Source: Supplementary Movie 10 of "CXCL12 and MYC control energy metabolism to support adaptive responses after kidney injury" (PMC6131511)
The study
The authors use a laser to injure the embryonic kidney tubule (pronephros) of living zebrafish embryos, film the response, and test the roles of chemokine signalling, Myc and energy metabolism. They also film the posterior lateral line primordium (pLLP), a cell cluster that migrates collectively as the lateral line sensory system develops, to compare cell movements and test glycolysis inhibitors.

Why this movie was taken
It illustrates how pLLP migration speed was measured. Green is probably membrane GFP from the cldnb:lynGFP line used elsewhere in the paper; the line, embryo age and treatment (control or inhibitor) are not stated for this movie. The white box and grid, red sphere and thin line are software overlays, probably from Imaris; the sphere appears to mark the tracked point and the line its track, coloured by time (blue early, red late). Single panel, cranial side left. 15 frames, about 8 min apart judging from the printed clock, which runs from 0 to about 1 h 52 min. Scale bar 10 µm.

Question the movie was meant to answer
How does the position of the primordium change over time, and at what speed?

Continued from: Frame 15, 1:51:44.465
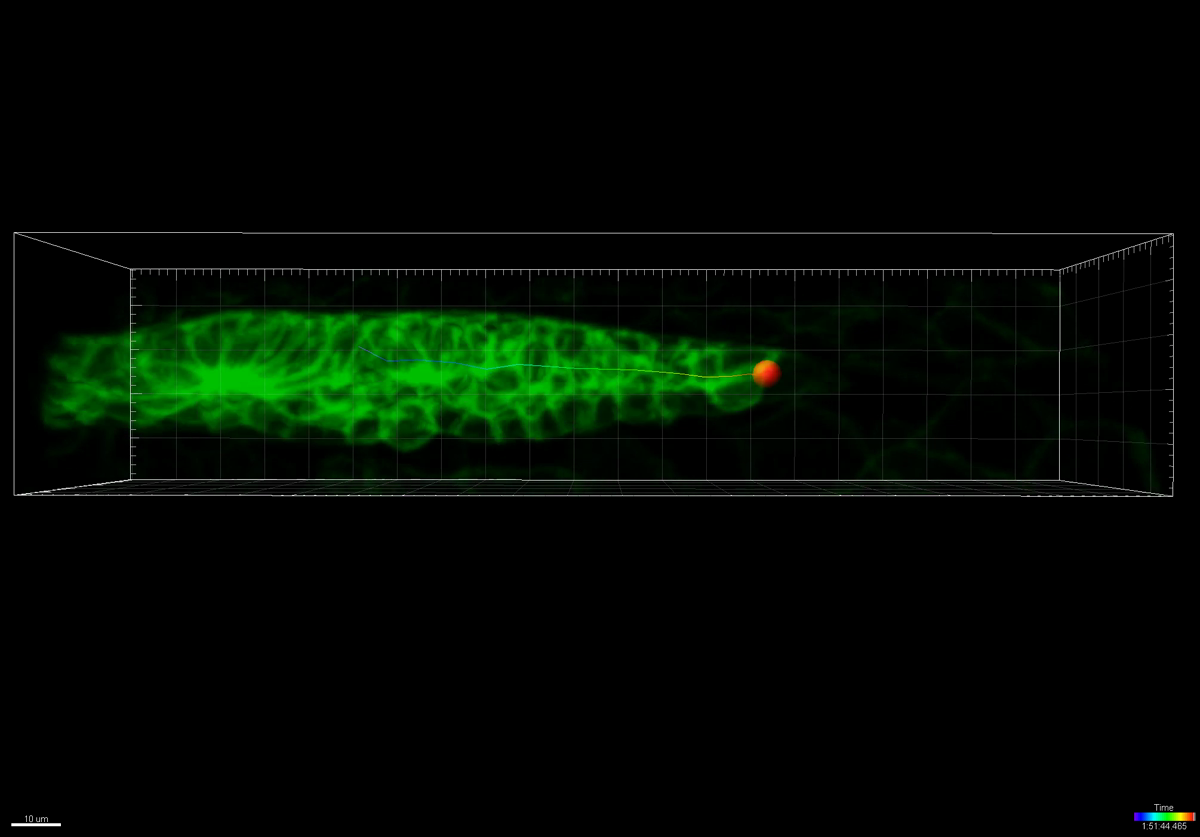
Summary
The primordium migrates tailward as a cohesive epithelium. Other zebrafish work shows that its leading cells follow Cxcl12a through Cxcr4b, cell contacts pass on force, and Fgf signalling organises trailing rosettes; none of these molecules is visible here. Nor can the movie show where force arises: traction measurements place the highest stresses in the middle and rear, not at the front (discussed in PMC13286361). From 0:00 to 1:04 the front advanced fairly evenly, about 50 µm at 47 µm/h. It gained about 15 µm by 1:20, then only about 10 and 7 µm in the next two 16 min intervals, ending near 82 µm at 1:52. The body moved more evenly: about 13 µm by 1:20, then 10 and 9 µm. The tip switched between blunt and tapered as leading cells rearranged without detaching. One membrane-rich focus entered view near the rear by 0:08 and travelled about 69 µm to mid-cluster by 1:52; a second became prominent at the rear edge by about 0:56–1:04. The visible rear edge hardly moved because the volume probably cropped the cluster while trailing cells entered. From 1:20, and clearly by 1:36–1:52, narrow cells converged on the rear focus, strongly suggesting a rosette. No deposition was seen.

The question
The primordium's front moves almost straight tailward, about 82 µm in 1 h 52 min, a mean near 44 µm/h. The frames at 0:00, 0:32, 1:04, 1:20 and 1:52 show the front near 0, 26, 50, 65 and 82 µm. The cell pattern behind it gives nearly the same total, about 79 µm or 43 µm/h, so the mean does not depend on the marker. Perspective could change these distances by several percent. The value is near the roughly 0.8 µm/min (48 µm/h) reported for intact embryos in one study (PMC7688310) and below about 60 µm/h in another (PMC13286361). Changes in speed are answered partly. The front's interval estimates range from 27 to 56 µm/h, but the body's only from about 35 to 50 µm/h, so much of the variation is tip remodelling or marker placement. A mild slowing of the body after 1:20, from about 45 to 37 µm/h, is probably real, its cause unknown. With one embryo of unstated treatment and no comparison, the movie cannot show whether migration depends on glycolysis.

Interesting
First, the two foci stay roughly 33–37 µm apart from 1:20 to 1:52, once the rear one is well inside the view. They could be successive rosettes whose spacing is set before deposition. I am fairly confident about the rear one, less about the middle one. Imaging ZO-1 or apical actomyosin in single planes, with and without Fgf receptor inhibition, would test this.

Second, the flanks differ: by 1:52 the upper cells are narrow and converge inward, while the lower cells are rounder and form a scalloped edge. This could reflect different packing or mechanics, but a tilted projection could mimic it. Confidence is low to moderate; 3D segmentation in several embryos would test it.

Third, the tip and body do not always advance equally. The tip gains 2–3 µm on the body as it tapers at 0:32–0:48, jumps ahead as it sharpens at 1:12–1:20, and falls about 2 µm short at 1:36–1:52 as it forms a lobe and upper extension. The tip may extend and retract around a steadier body, as expected if much of the force arises behind it, but marker placement could add to this. Confidence is moderate for the difference and low for the cause; tracking nuclei and mosaic-labelled leader actin at shorter intervals would separate the two.

